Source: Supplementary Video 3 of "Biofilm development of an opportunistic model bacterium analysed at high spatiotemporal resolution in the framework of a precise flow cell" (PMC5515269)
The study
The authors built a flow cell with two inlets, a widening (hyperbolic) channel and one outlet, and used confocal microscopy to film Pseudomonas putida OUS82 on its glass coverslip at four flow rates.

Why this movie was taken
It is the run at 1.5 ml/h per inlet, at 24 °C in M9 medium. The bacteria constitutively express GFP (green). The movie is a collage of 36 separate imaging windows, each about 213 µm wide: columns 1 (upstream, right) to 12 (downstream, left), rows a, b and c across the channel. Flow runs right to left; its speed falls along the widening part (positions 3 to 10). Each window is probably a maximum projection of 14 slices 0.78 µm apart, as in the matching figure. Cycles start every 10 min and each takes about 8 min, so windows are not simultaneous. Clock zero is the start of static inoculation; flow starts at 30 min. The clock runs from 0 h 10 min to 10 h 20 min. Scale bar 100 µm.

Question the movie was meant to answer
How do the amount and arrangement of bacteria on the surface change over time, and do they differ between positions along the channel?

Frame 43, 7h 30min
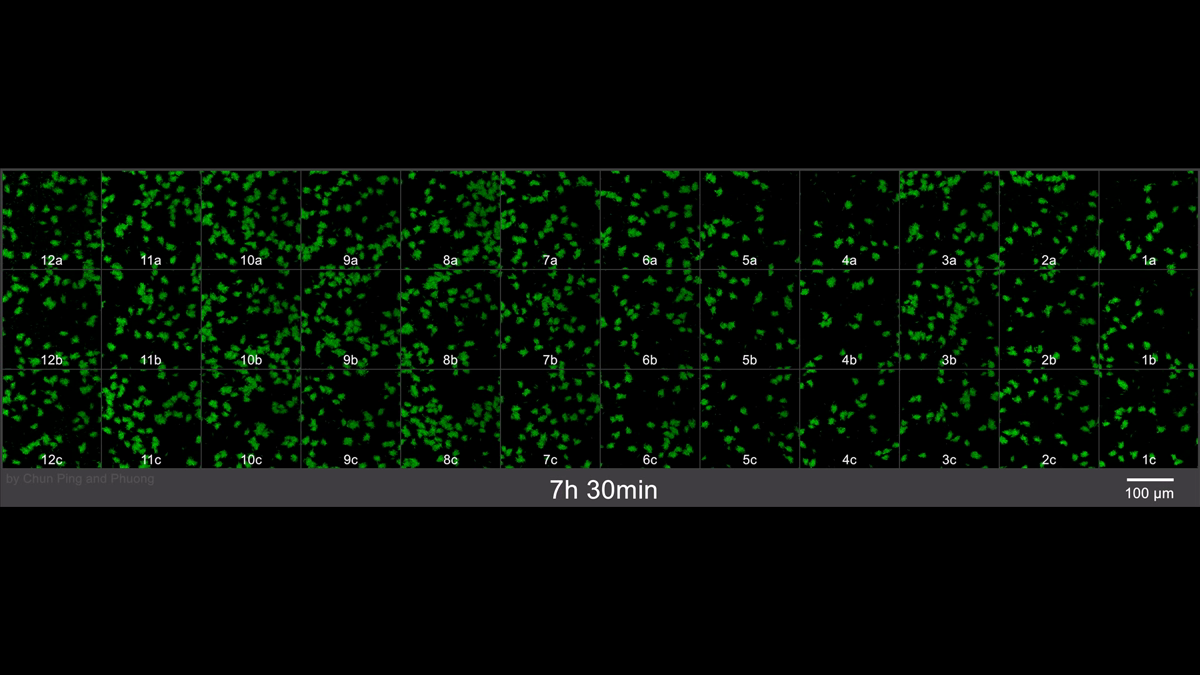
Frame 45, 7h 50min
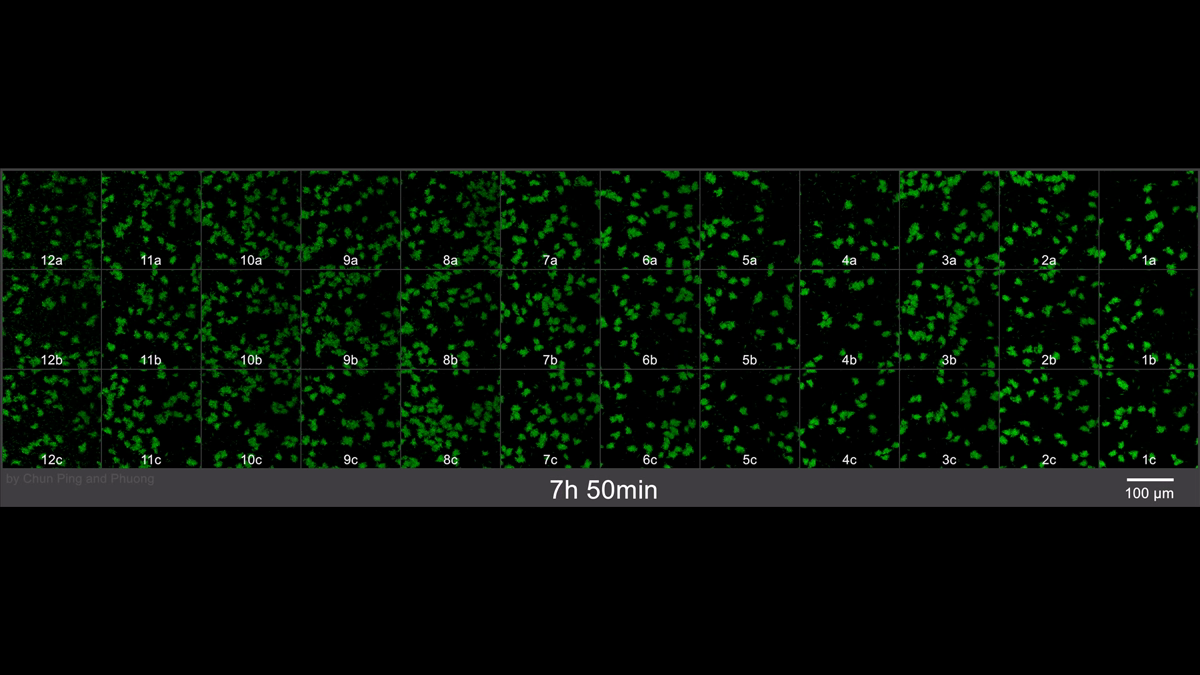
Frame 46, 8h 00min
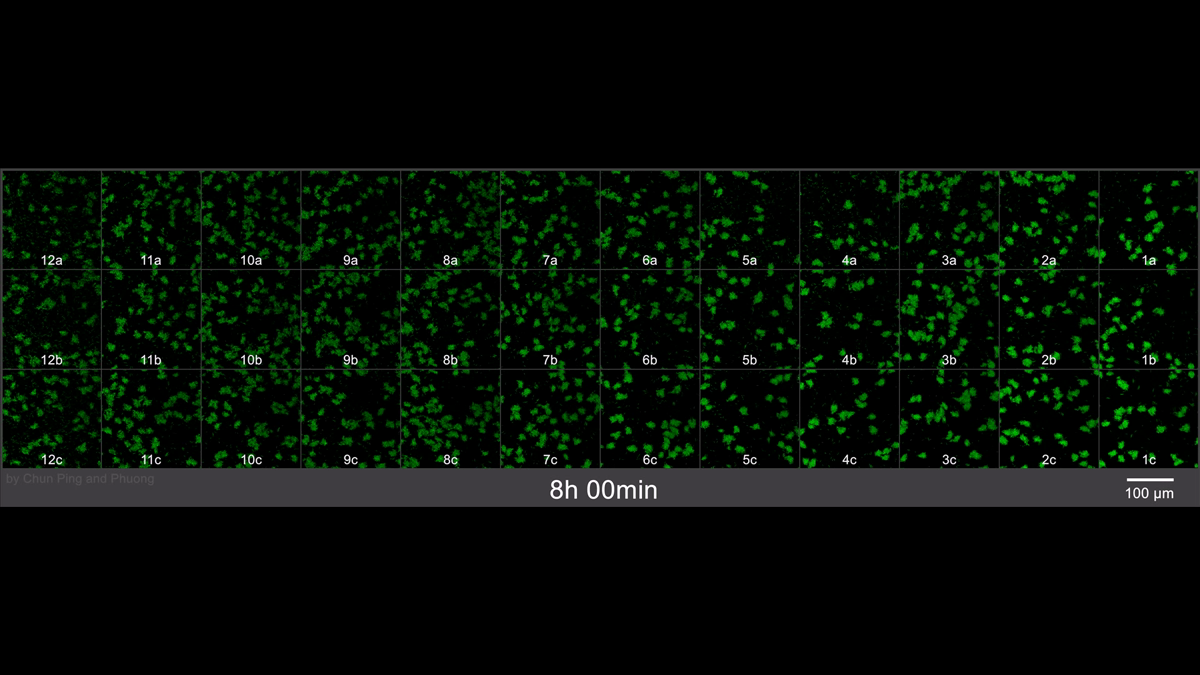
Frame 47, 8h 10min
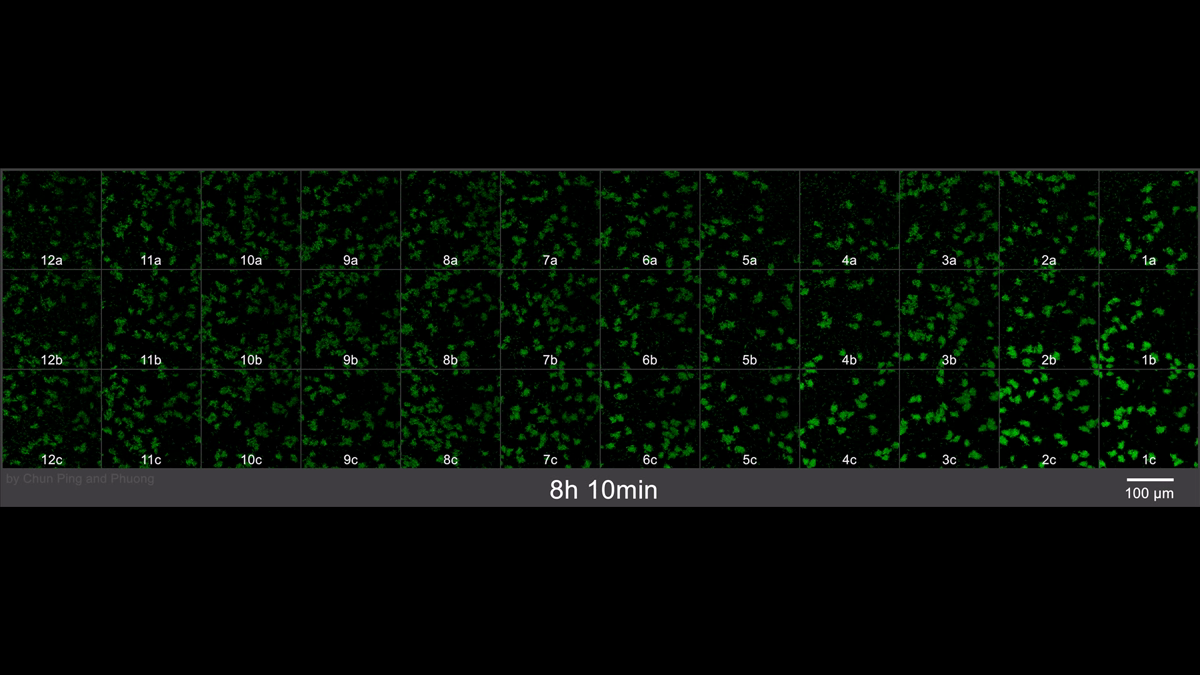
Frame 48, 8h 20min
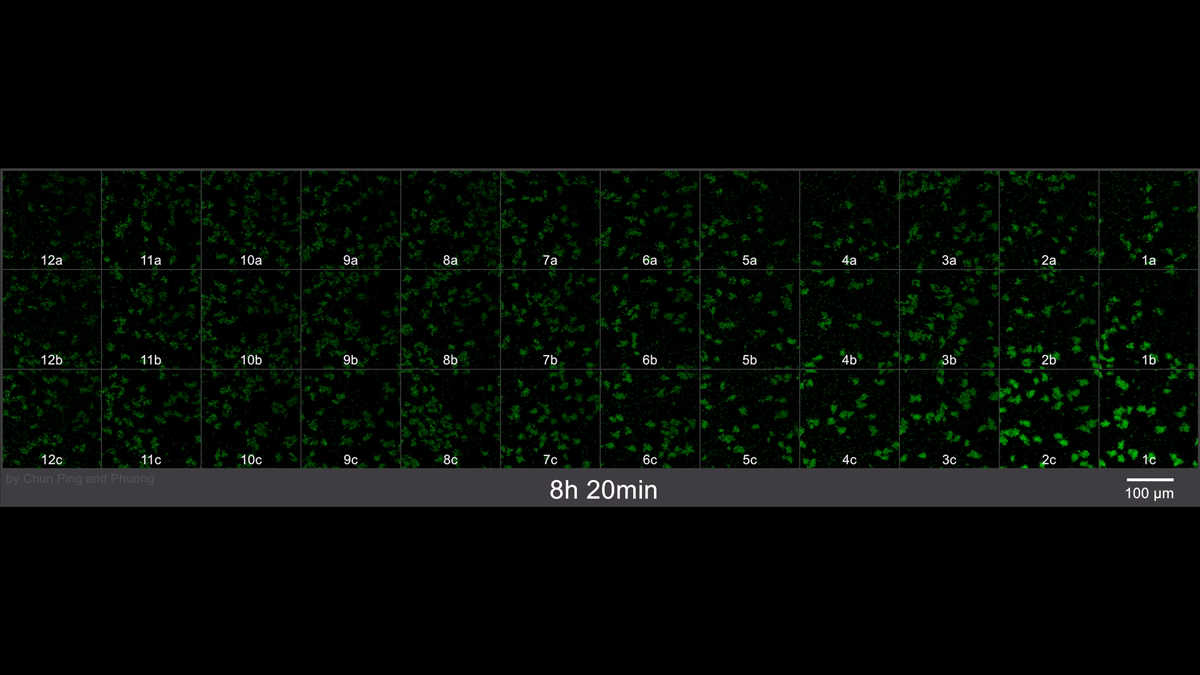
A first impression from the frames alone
A dispersal front that travels against the flow and sideways across the two inlet streams. Seen: after hours of steady growth in place, colonies fray and specks fill the gaps, first in column 12 (about 7 h 30 to 7 h 50 min), then columns 8 and 7 (8 h), then row a to the inlet end (8 h 10 min), 1b and 2b (8 h 20 min), and 1c and 2c last (8 h 30 to 8 h 40 min). Known: starvation or low oxygen can make P. putida lower cyclic-di-GMP and release LapA. Inference: colonies read a supply that fails first downstream and on one side, so a drifting released signal or shear fits the order poorly. According to the notes, the upstream advance recurs in two companion runs while the last row to loosen changes. That suggests the sideways bias belongs to the inlet conditions of each run, perhaps unequal supply or biofilm growing inside one inlet line.

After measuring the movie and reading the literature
Biofilm breaks up earlier on one side
In three of four filmed runs, one per flow rate, this bacterial film broke up on average 9 to 42 minutes earlier on one side of the channel than the other, with the side changing between runs, perhaps because the two merged inlet streams differ, although that cause was not tested.

What is untested comes first. Nobody measured or changed the inlets, oxygen or nutrients, and there is one filmed run per flow rate, so flow and run cannot be separated. The diffusion test I could run did not decide.

What is seen: Pseudomonas putida colonies grow in place for hours, then come apart. I timed each of 36 windows by the fall of its green signal to half of its peak. In the main movie the inlet end lags the outlet end by 19 min, and row c lags row a in 12 of 12 columns, by 13 min on average and 17 min in the inlet half. Rows are equally bright beforehand, an imaging cycle takes 8 min, density does not remove the row effect, and colonies visibly fray. Scan order could still contribute to the smaller downstream lags. First specks in the gaps, which the reader relied on, did not reproduce the row order.

Of three other flow rates, two show a side bias. At 0.5 ml/h row c is again last, by 9 min (12 of 12 columns). At 4.0 ml/h row a is last, by 42 min (12 of 12), though rows b and c hardly differ, much of the lag is slower decay, and sloughing occurs. At 0.1 ml/h the bias is 1 min (7 of 12) while the outlet-to-inlet lag is 72 min. At 4.0 ml/h rows b and c do not follow the outlet-to-inlet order at half-fall.

In all three biased runs the offset is smaller downstream. Two inlet streams that differ and slowly mix would do this (inference). But a straight line fits about as well as diffusion, the fitted diffusion is too fast, and the 0.1 ml/h profile does not match in shape. I put this explanation at about 0.55. The reader's link to inlet conditions is plausible; the claim that supply fits better than a carried signal is not supported, since a product made along the channel is also richest at the outlet, as the authors propose. Starvation is a known trigger in this species.

The source paper states the outlet-to-inlet spread. It plots the side difference in Fig. 3b and Supplementary Video 5 without comment in the text, averaging rows. Nine title-and-abstract searches found no such offset elsewhere. What is new is a described, run-dependent side bias in published data, without a tested cause. Swapping or conditioning one inlet would decide it.

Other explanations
1. Product or signal made along the channel and carried downstream (authors' postulate). For: highest at the outlet, so its threshold is crossed there first and the crossing point moves upstream; unequal biofilm in the inlet arms would give a side bias. Against: nothing specific. The reader's claim that this fits the order poorly is wrong. Not separable from supply failure here.
2. Supply running out downstream first. For: starvation triggers P. putida dispersal (PMC5741744). Against: the authors found no difference in growth rate or maximal biovolume along the channel. Undecided. Rivals 1 and 2 are both versions of the stream explanation.
3. Scan order. For: windows are not simultaneous, and a 3-9 min lag (columns 7-11 at 0.5 and 1.5) lies within or near the cycle. Against: inlet-half lags of 15-55 min exceed the 8-9 min cycle, the sign flips at 4.0, and the lag is about 1 min at 0.1. Under 5% as the main cause; may contribute downstream.
4. Focal tilt, bleaching, display scaling. For: the cell is set up anew, so tilt could differ by run (inference). Against: rows equally bright before the drop, visible fraying, agreement with 3D biovolume. About 5%.
5. Colony density. For: raw rho -0.84 in the main movie, and a density term of -45.8 +- 18.4 min at 4.0. Against: row effect remains 6.1, 4.4 and -18.0 min per row after adjustment at 1.5, 0.5 and 4.0. Under 10%.
6. Unequal shear, pump delivery or sloughing. For: the authors report sloughing at 4.0, 1b and 1c look bare late, and at 4.0 row a stands apart rather than a graded order. Against: does not readily explain fading of the bias downstream at 0.5. About 25%, mostly for 4.0.

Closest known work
Nearest opened: PMC5515269 (source, full text): same movie; states the outlet-to-inlet spread and plots the rows. Left as new: naming the side bias, timing it, and its reversal at 4.0 and near absence at 0.1.
PMC5741744 (opened, selected passages): starvation triggers P. putida dispersal through the stringent response, BifA, LapD/LapG and LapA. Same species, plausible mechanism; passages read concern microtiter biofilms, not channel position.
Abstracts only: PMC10617509 (respiratory inhibition triggers P. aeruginosa dispersal); PMC6872173 (accumulating autoinducers and V. cholerae dispersal); PMC4511412 (model of quorum-sensing-induced detachment). Each supports a kind of trigger; none of these abstracts describes an offset between inlet streams.
Nine searches found no such offset. Search matches titles and abstracts only, so this is weak evidence of absence.

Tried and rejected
- Gap-speck onset as timing: noisy, missing in some windows, wrong sign at 0.5. Not used, and counted against the reader's speck-based order.
- Shared-diffusion models: no better than a straight line overall and D too high. Not counted as proof.
- The 0.1 run as a diffusion test: with an assumed 20-min inlet difference the models predict their largest offset in column 1 (7-11 min), falling steadily; observed 0.9 in column 1 and about 5.6 in columns 2-3. Not a match in shape.
- Column 12 rebound: weak or absent.
- Density as cause: row effect survives adjustment.
- Reader's argument against a drifting signal: rejected on transport grounds (inference).
- Reader's restriction of the order to the inlet end: corrected.
- Not run: per-window acquisition times (order not given), inlet swap, oxygen map, lapG mutant, Run 2 movies (not supplied).

